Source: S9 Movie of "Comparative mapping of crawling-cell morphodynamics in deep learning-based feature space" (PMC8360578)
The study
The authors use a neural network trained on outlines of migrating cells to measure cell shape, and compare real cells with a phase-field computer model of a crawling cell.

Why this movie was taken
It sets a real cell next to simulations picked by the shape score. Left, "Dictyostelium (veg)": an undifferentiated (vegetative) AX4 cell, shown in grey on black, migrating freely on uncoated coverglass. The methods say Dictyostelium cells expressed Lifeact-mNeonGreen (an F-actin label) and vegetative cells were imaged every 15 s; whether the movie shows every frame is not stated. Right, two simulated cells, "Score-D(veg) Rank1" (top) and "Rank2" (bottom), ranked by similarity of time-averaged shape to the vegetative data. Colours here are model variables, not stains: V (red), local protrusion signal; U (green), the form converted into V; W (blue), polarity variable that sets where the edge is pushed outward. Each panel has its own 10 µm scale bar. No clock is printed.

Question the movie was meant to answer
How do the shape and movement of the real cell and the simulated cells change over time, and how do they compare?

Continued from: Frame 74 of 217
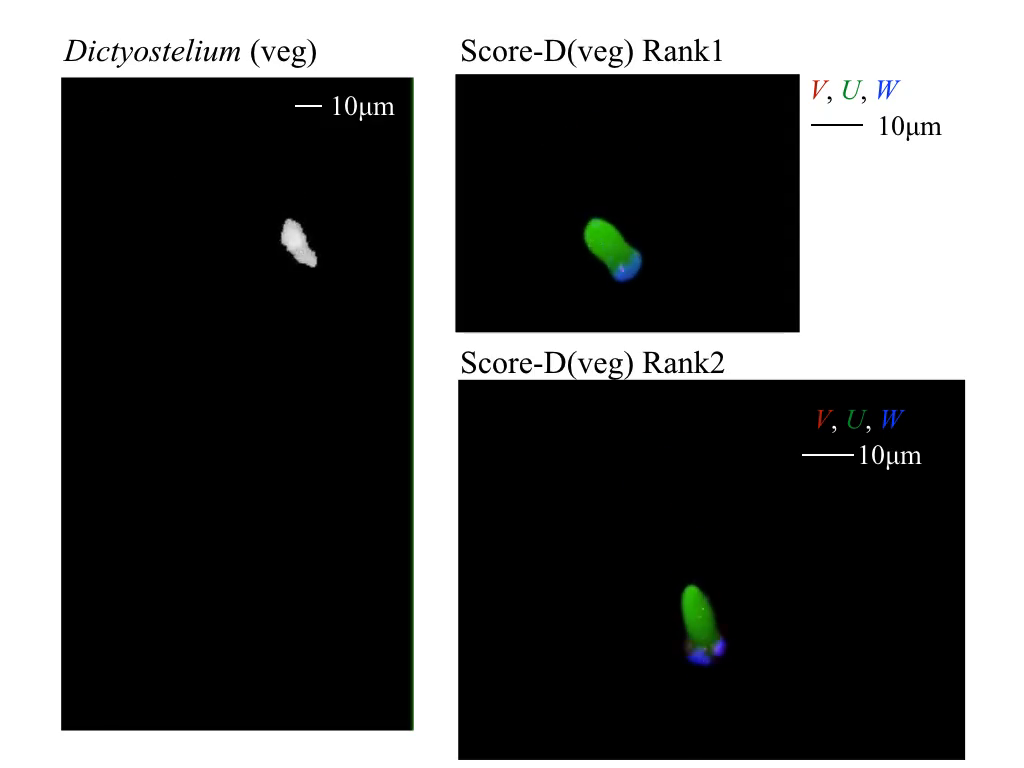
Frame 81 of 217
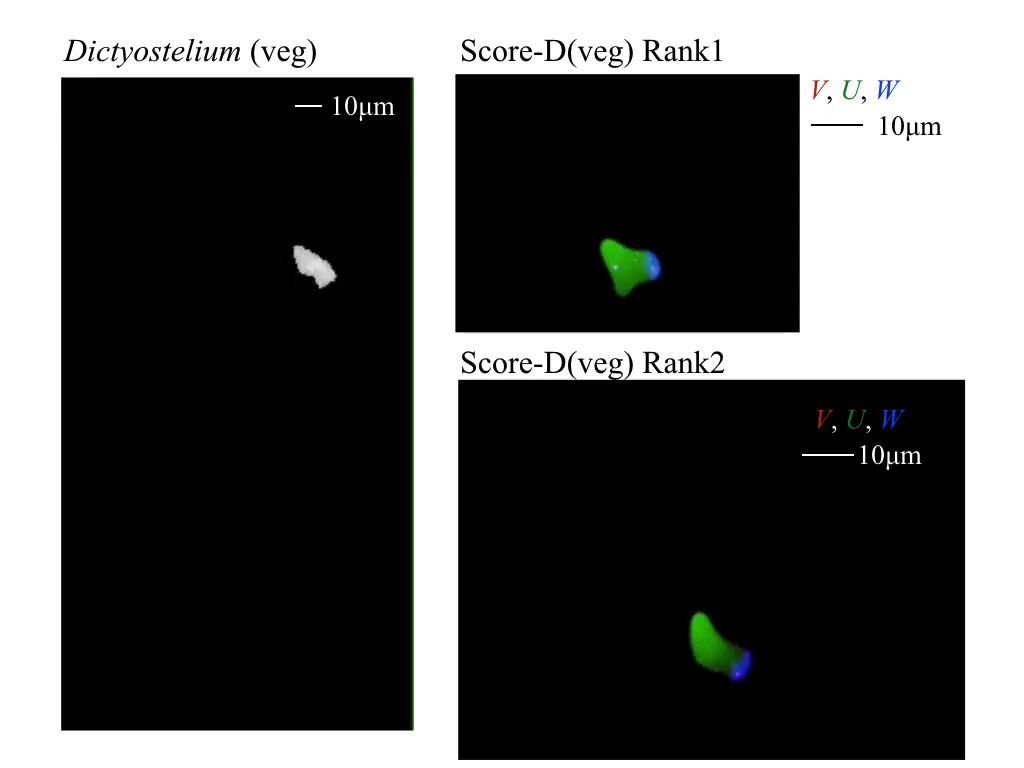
All three cells now turn the same way: the front divides and the arm at the side takes over. The real cell's narrow arm broadens, a corner pushes out of its flank to make the cell triangular, and the old leading corner then blunts and is absorbed. The body realigns into a blunt wedge about 20 µm long behind a broad, squared front, moving about 10 µm. Ras/PI3K and Arp2/3 activity probably spread sideways and persisted in the new corner while contraction drew in the old one.

The Rank1 cell's W cap widens and splits into two patches that pull apart, giving a Y-shaped cell much like the real cell's earlier fork. The smaller patch, nearer the old heading, fades, leaving a U-filled corner without drive, so the cell turns sharply over about 4 µm.

The Rank2 cell's contest also ends: its tip patch dwindles as the flank patch grows and pushes out a bud, bending the body over about 5 µm. The losers' decline beside growing winners again fits competition for a limited resource, or mutual inhibition.

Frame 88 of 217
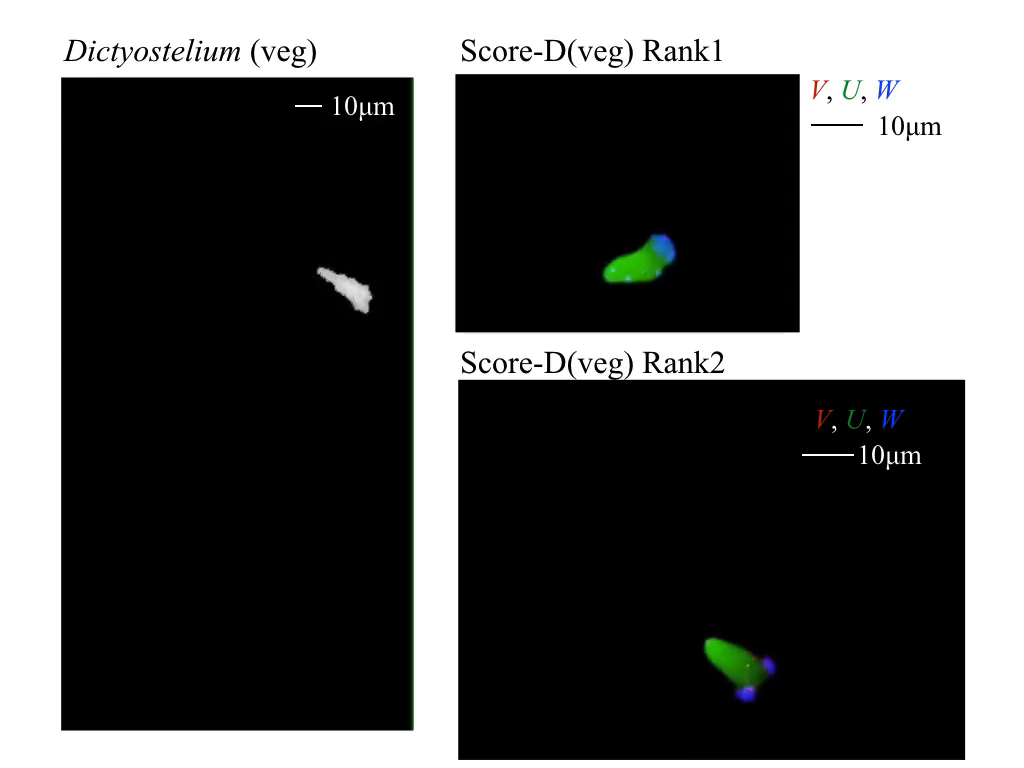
The real cell makes its fastest run so far, about 15 µm, because it resolves a forked front with little turning. Two corners spread from its squared lead and a smaller bump joins them. All are then absorbed as the body streams between them into a rod about 25 µm long with a thin tail. Arp2/3-driven protrusion probably shifted among these sites while rear contraction kept one axis. The lead has since broadened, with a corner on one flank that could start another turn.

The Rank1 cell absorbs its U-filled corner, where a small W spot returns only briefly. A weak W patch flares at the rear and dies within a few frames, while the main cap gathers at the front's other corner and grows on a narrowing neck. This reorientation leaves a net shift of only 2–3 µm.

The Rank2 cell's winning cap did not stay whole: it widens, then splits into two similar W patches, each pushing out a knob, with V along nearby margins. The body straightens and still gains about 5 µm, so two fronts on the same side pull less against each other than Rank1's earlier opposed caps.

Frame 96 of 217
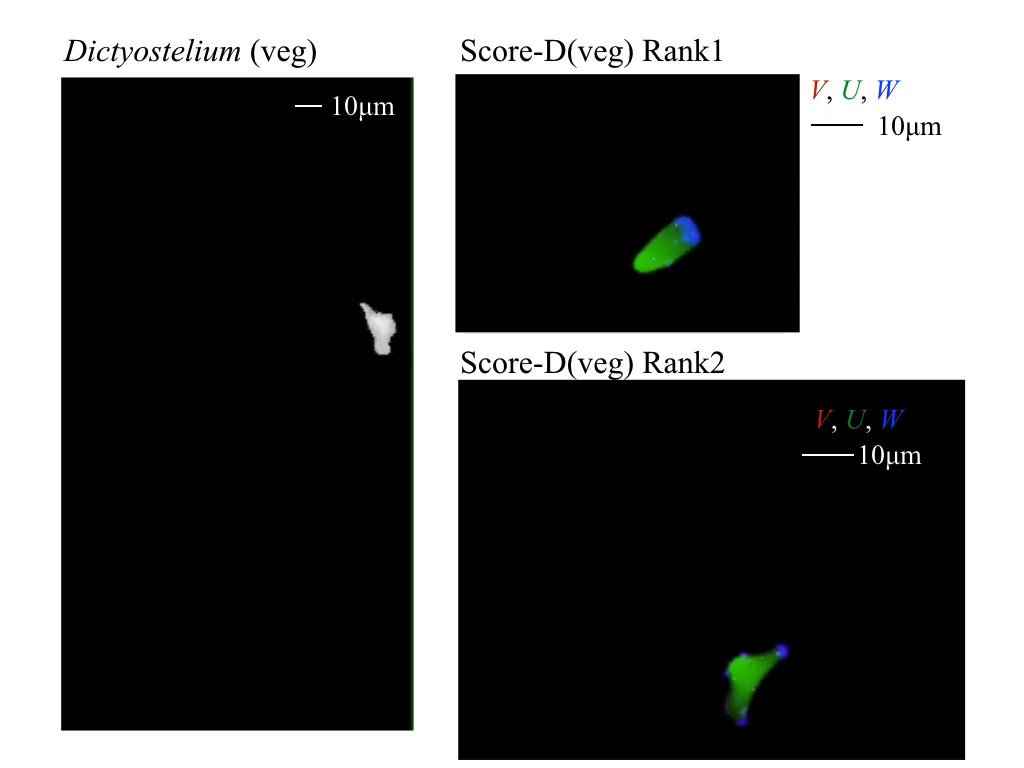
The real cell makes its fastest run yet, about 19 µm, because one front stays in control for most of it. The flank corner that looked like a rival is absorbed, and the body smooths into a wedge with a rounded lead and thin tail. That lead then splits into two points. The one nearer the old heading fills into a blunt lobe and the other shrinks to a shoulder; since the lobe still points about 25° to one side of that heading, it starts a turn. Arp2/3 activity probably stayed in one broad zone before dividing, while rear contraction kept pace.

The Rank1 cell shows the same link between single polarity and speed: its W cap spans the front, its rear swings into line, its waist disappears, and it gains about 6 µm.

The Rank2 cell does the opposite. Its two W knobs separate from about 7 to 16 µm apart, stretching the body between them as the old rear is drawn in, so their shared direction was temporary. Both patches have since shrunk, while small W spots appear near the old rear, leaving no clear winner; the cell shifts about 3 µm.

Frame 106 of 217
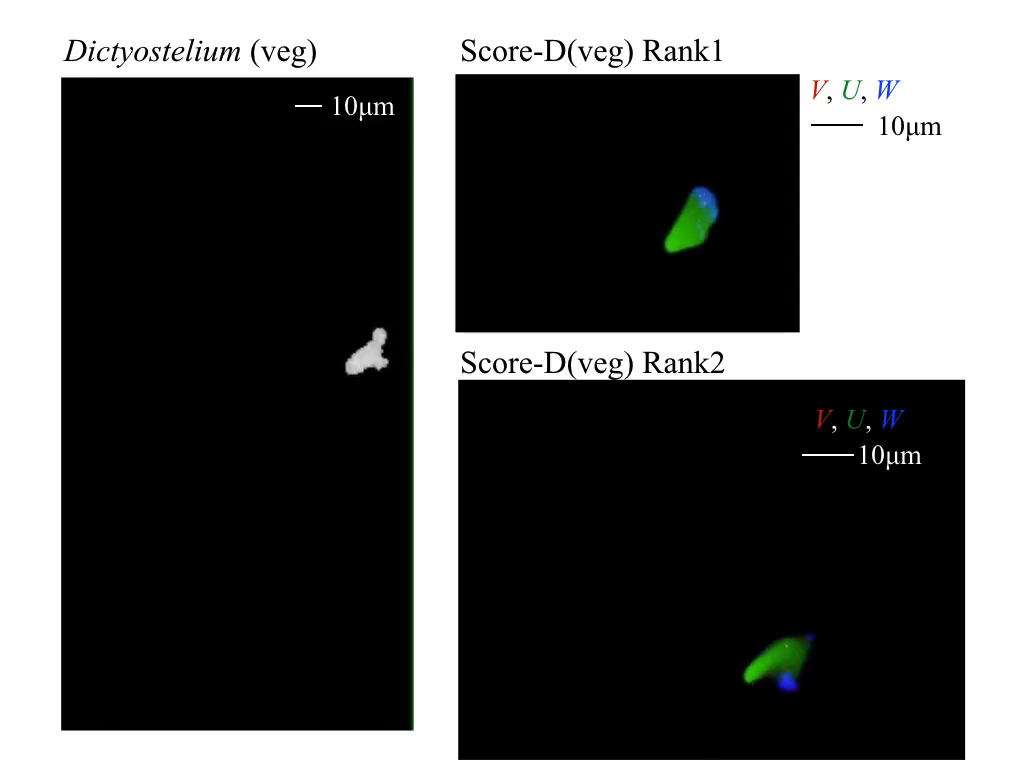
The real cell completes the turn begun when its lead split. The blunt lobe extends into a thick arm, bending the body into a curve as the thin tail is absorbed. The arm then becomes the new lead, roughly a right angle from the old heading, while the former upper body narrows to a knob on a neck. The cell moves about 10 µm, half its previous run, so turning costs it progress. Arp2/3 activity probably persisted in the arm while cortical contraction emptied the rest. A small corner on its flank may be the next rival.

The Rank2 cell settles its stretched contest: one end's W recovers and swells while the opposite patch and rear spots vanish. That cap then divides, with faint V between the halves, and the flank patch pushes out a bud as the tip patch dwindles to a spike. Winning thus gives only brief control. The cell gains 6–7 µm.

The Rank1 cell's cap spreads down one flank and nearly splits, but W then forms a continuous band again. It turns slightly and advances about 7 µm.

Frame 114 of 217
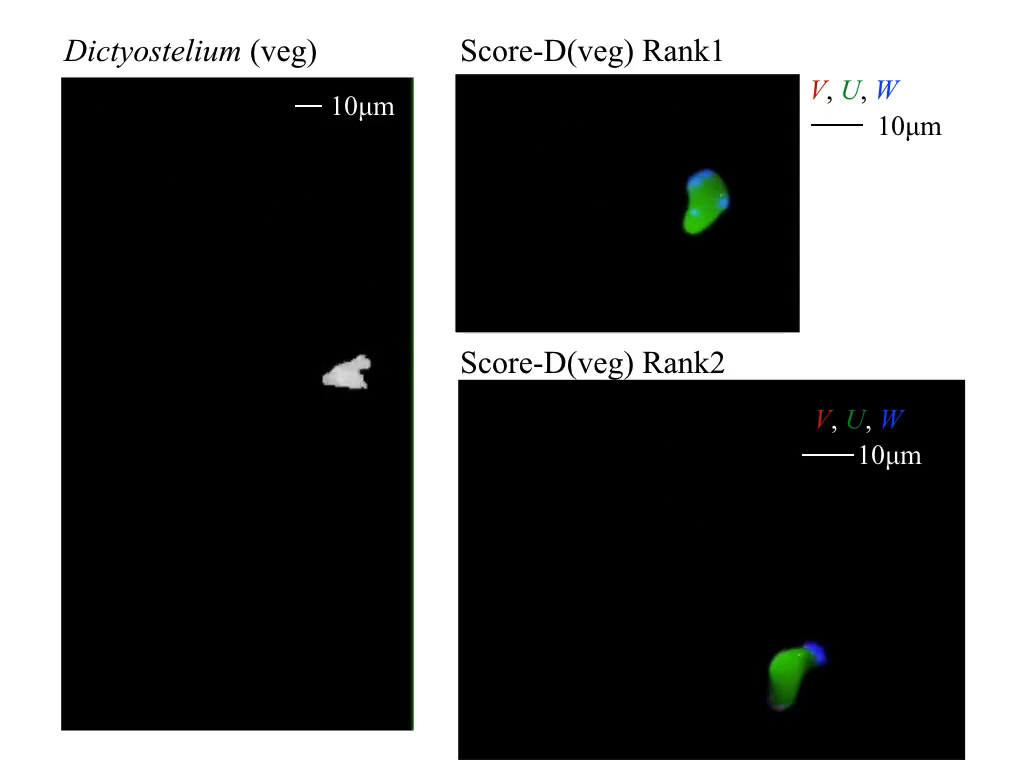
The real cell first consolidates its new front, then loses its simple axis to a flank protrusion. The small corner expected to rival the lead is absorbed, and the neck fills out to make a rod with a broad front. A lobe then grows from the flank and hooks the body, while the lead narrows and swings slightly away from it. The lobe and old rear now trail as two arms, and the cell gains about 10 µm. Arp2/3 activity probably arose briefly on the flank without displacing the front.

The Rank2 cell reverses its contest: the dwindling tip patch recovers, with V appearing beside it, while the flank patch shifts, fades and vanishes. A nearly lost front can therefore still win, so the earlier decline was not decisive. Opposed pulling limits its shift to about 3 µm.

The Rank1 cell's cap gathers, shows brief V, then slides to the other front corner. New W spots arise on both flanks, bending the body over about 4–5 µm.

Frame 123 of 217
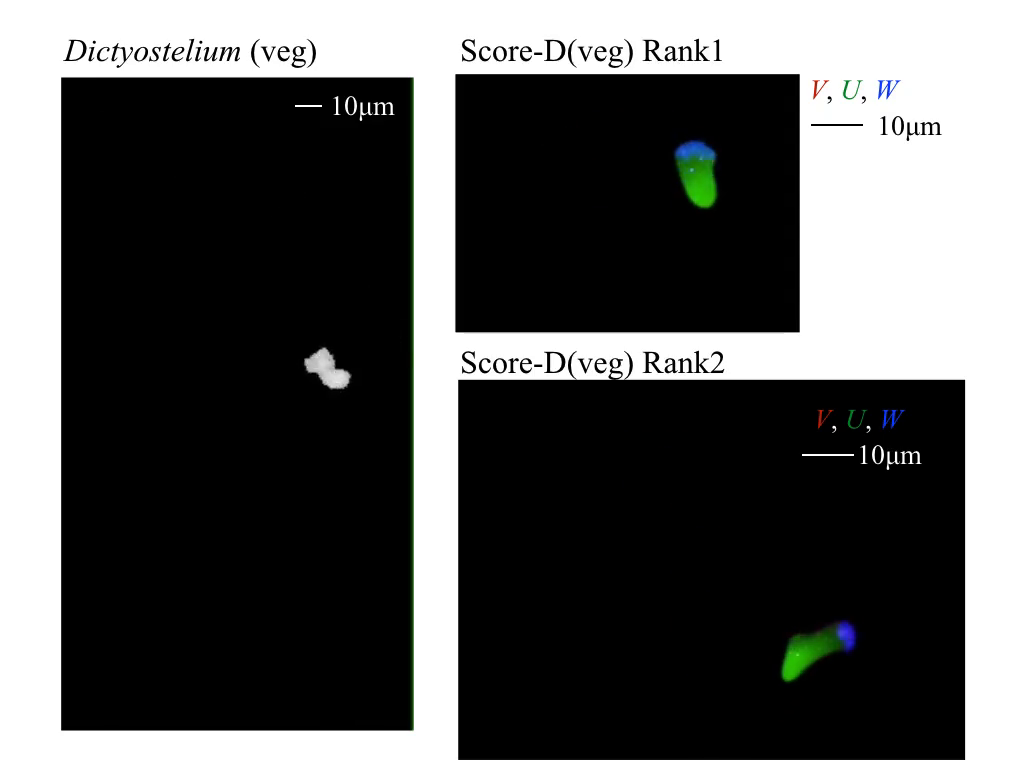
The real cell ends its three-armed state by withdrawing both trailing arms, then starts a turn with a new pseudopod. It rounds into a compact oval, and a narrow arm emerges beside its leading end. Cytoplasm fills the arm into a broad lobe, leaving a two-lobed cell with a waist, angled roughly 45° from the old heading. It gains only about 8 µm. Cortical contraction probably cleared the old arms before Ras/PI3K and Arp2/3 activity restarted at the new site. The lobe has not yet emptied the old body, so the turn is unfinished.

Both simulations again suppress rivals. The Rank1 cell loses its flank W spots, its front cap widens across the whole end, and the bent body straightens into a club, advancing about 6 µm. The Rank2 cell grows a second W patch on one shoulder, with V beside it, and pushes out a bud. That patch then fades, leaving faint V along the margin, while the tip cap persists and the cell gains 6–7 µm. Here the established front wins, unlike the real cell's shift to a newer one.

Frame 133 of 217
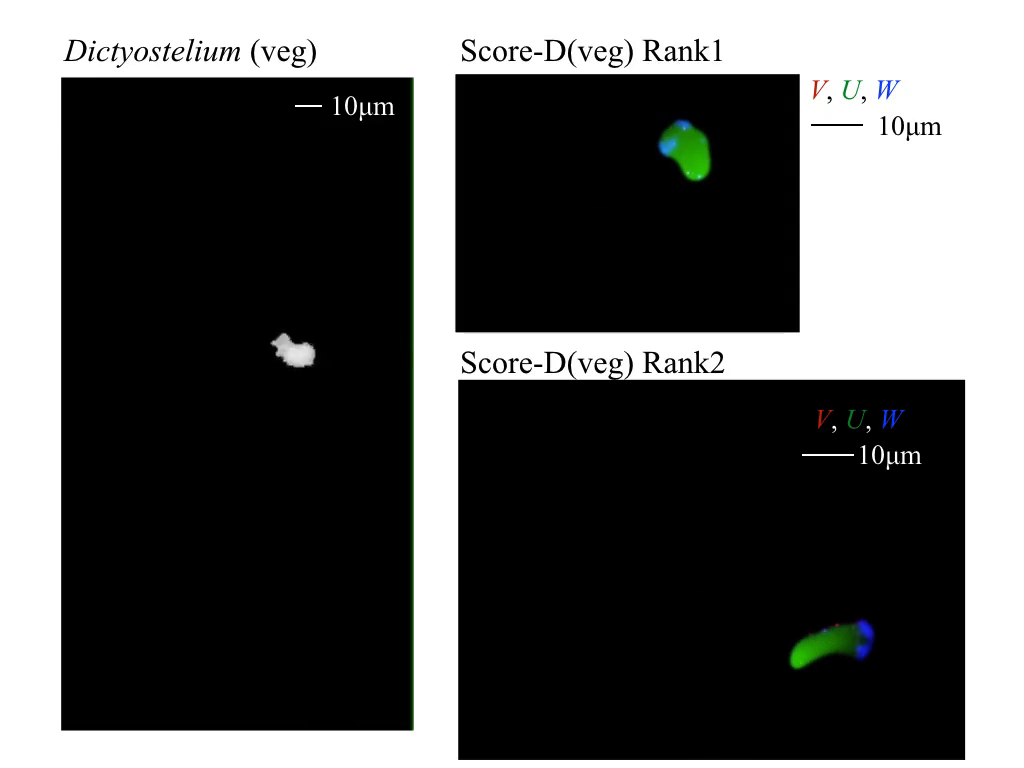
The real cell completes its turn by emptying the old body into the new lobe. The lobe broadens while the old lobe thins to a tail and is drawn in, leaving a compact oval about 13 µm further along the lobe's heading. Corners then form, and a short arm with a notched tip pushes out of the leading end. Ras/PI3K and Arp2/3 activity probably persisted in the lobe while rear contraction drove cytoplasm forward, before a narrower site restarted protrusion.

The Rank1 cell loses its single front. Its W cap splits between the two front corners, one patch fades, and the survivor grows and then appears to divide again. Rear W spots flare and weaken. The body becomes shorter and broader, bends toward the stronger patch and gains about 5 µm.

The Rank2 cell's cap first shows a burst of V, then spreads into a two-lobed W band, consistent with V preceding W expansion. After about 3 µm, its shape and W pattern stop changing altogether, so this simulation's playback has probably ended; the stillness should not be read as a pause.

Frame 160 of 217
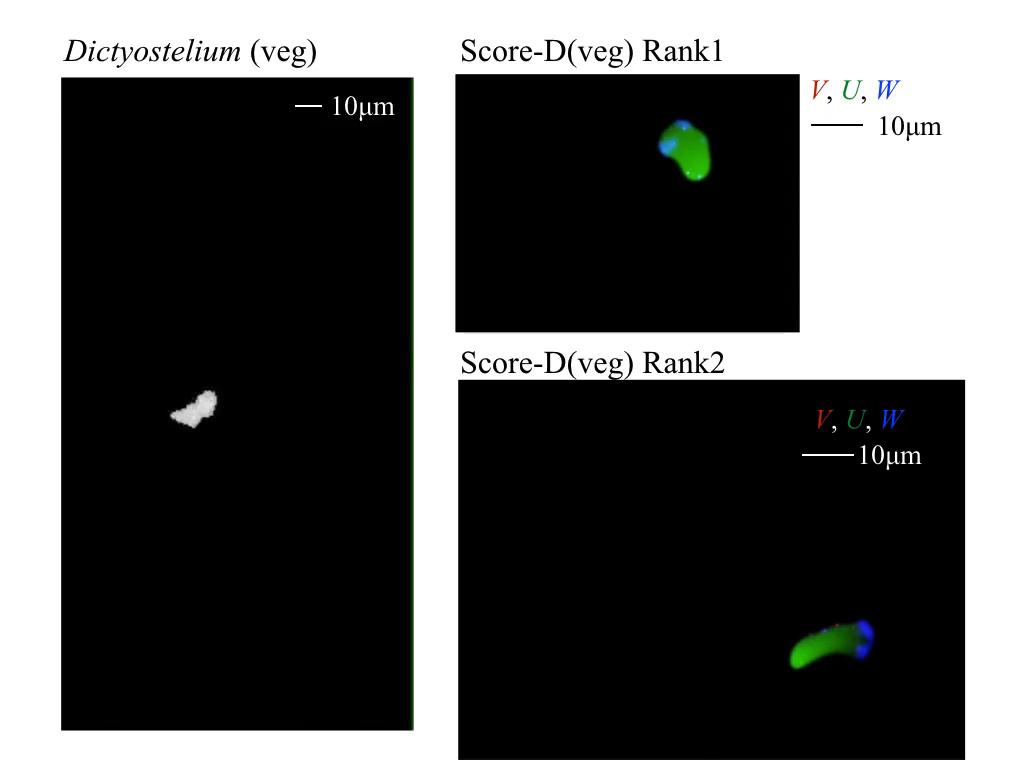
The real cell travels about 43 µm net over this longer interval, on a fairly straight path, because its first front stays in control until a turn. Cytoplasm fills the notched arm, and the body stretches into a slim rod about 23 µm long while the heading swings gradually to one side. Progress is fastest as this rod forms, matching the pace of its earlier best run. The lead then narrows, broadens again and pushes out a side corner, leaving the old rear as a knob on a neck. The cell pulls this knob in, becomes a compact star with several corners and shifts mostly sideways, more slowly, before extending a pointed lead near its earlier heading. Arp2/3 activity probably stayed in one zone, then scattered among corners until one won, while contraction cleared the rear.

Both simulations are now unchanged throughout, so Rank1's playback has probably ended too. Its two-patch contest remains unresolved, and the stillness does not mean lost motility.

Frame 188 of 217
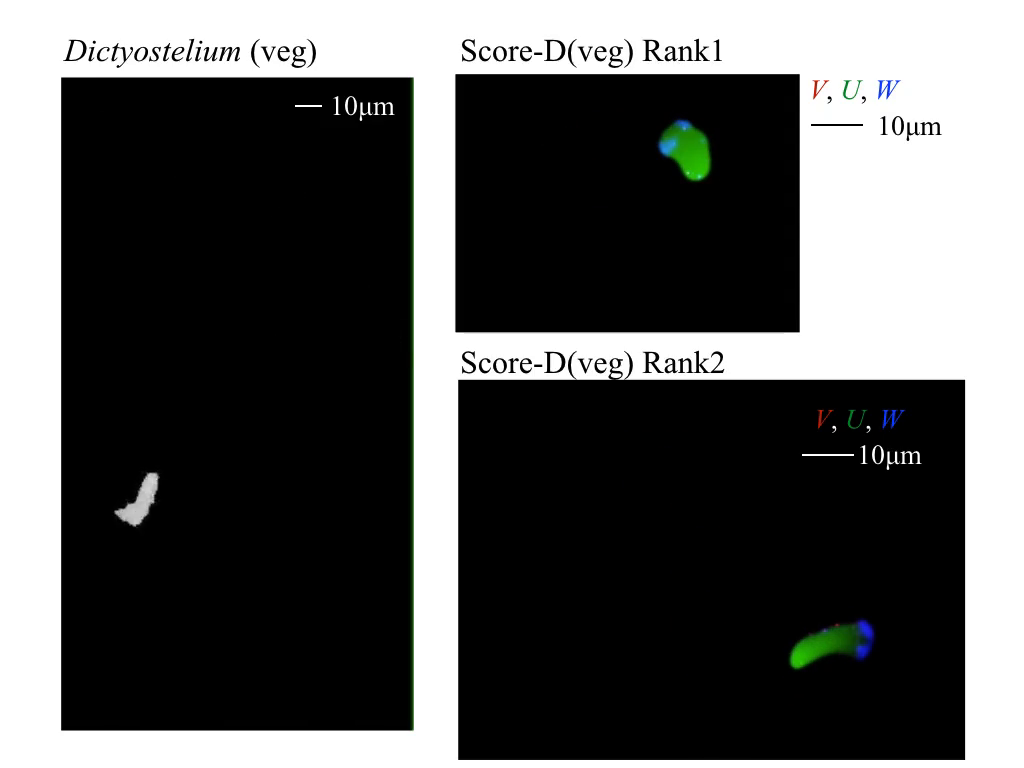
The real cell advances about 40 µm net in two runs separated by a stall, because its front is lost and rebuilt midway. The pointed lead that ended the last interval does not persist. The neighbouring corner takes over, and the body stretches into a bent rod about 22 µm long as the heading swings slightly. A thin arm shoots out of the flank near the lead and is withdrawn again within a few frames. The narrowing rear is then drawn in, leaving a compact cell.

From that compact cell a narrow arm pushes out of the leading end, angled away from the heading, but the body barely moves. The arm shrinks back among several short corners. Protrusion on the other side then prevails, and the cell lengthens again with a broad, hooked lead and a tapering rear, regaining speed near its earlier heading. Ras/PI3K and Arp2/3 activity probably failed to last in the arms and re-formed beside them, while rear contraction pushed cytoplasm into the new front. The pointed corner of that lead may start another turn.

Both simulations remain unchanged, so only the real cell is informative here.

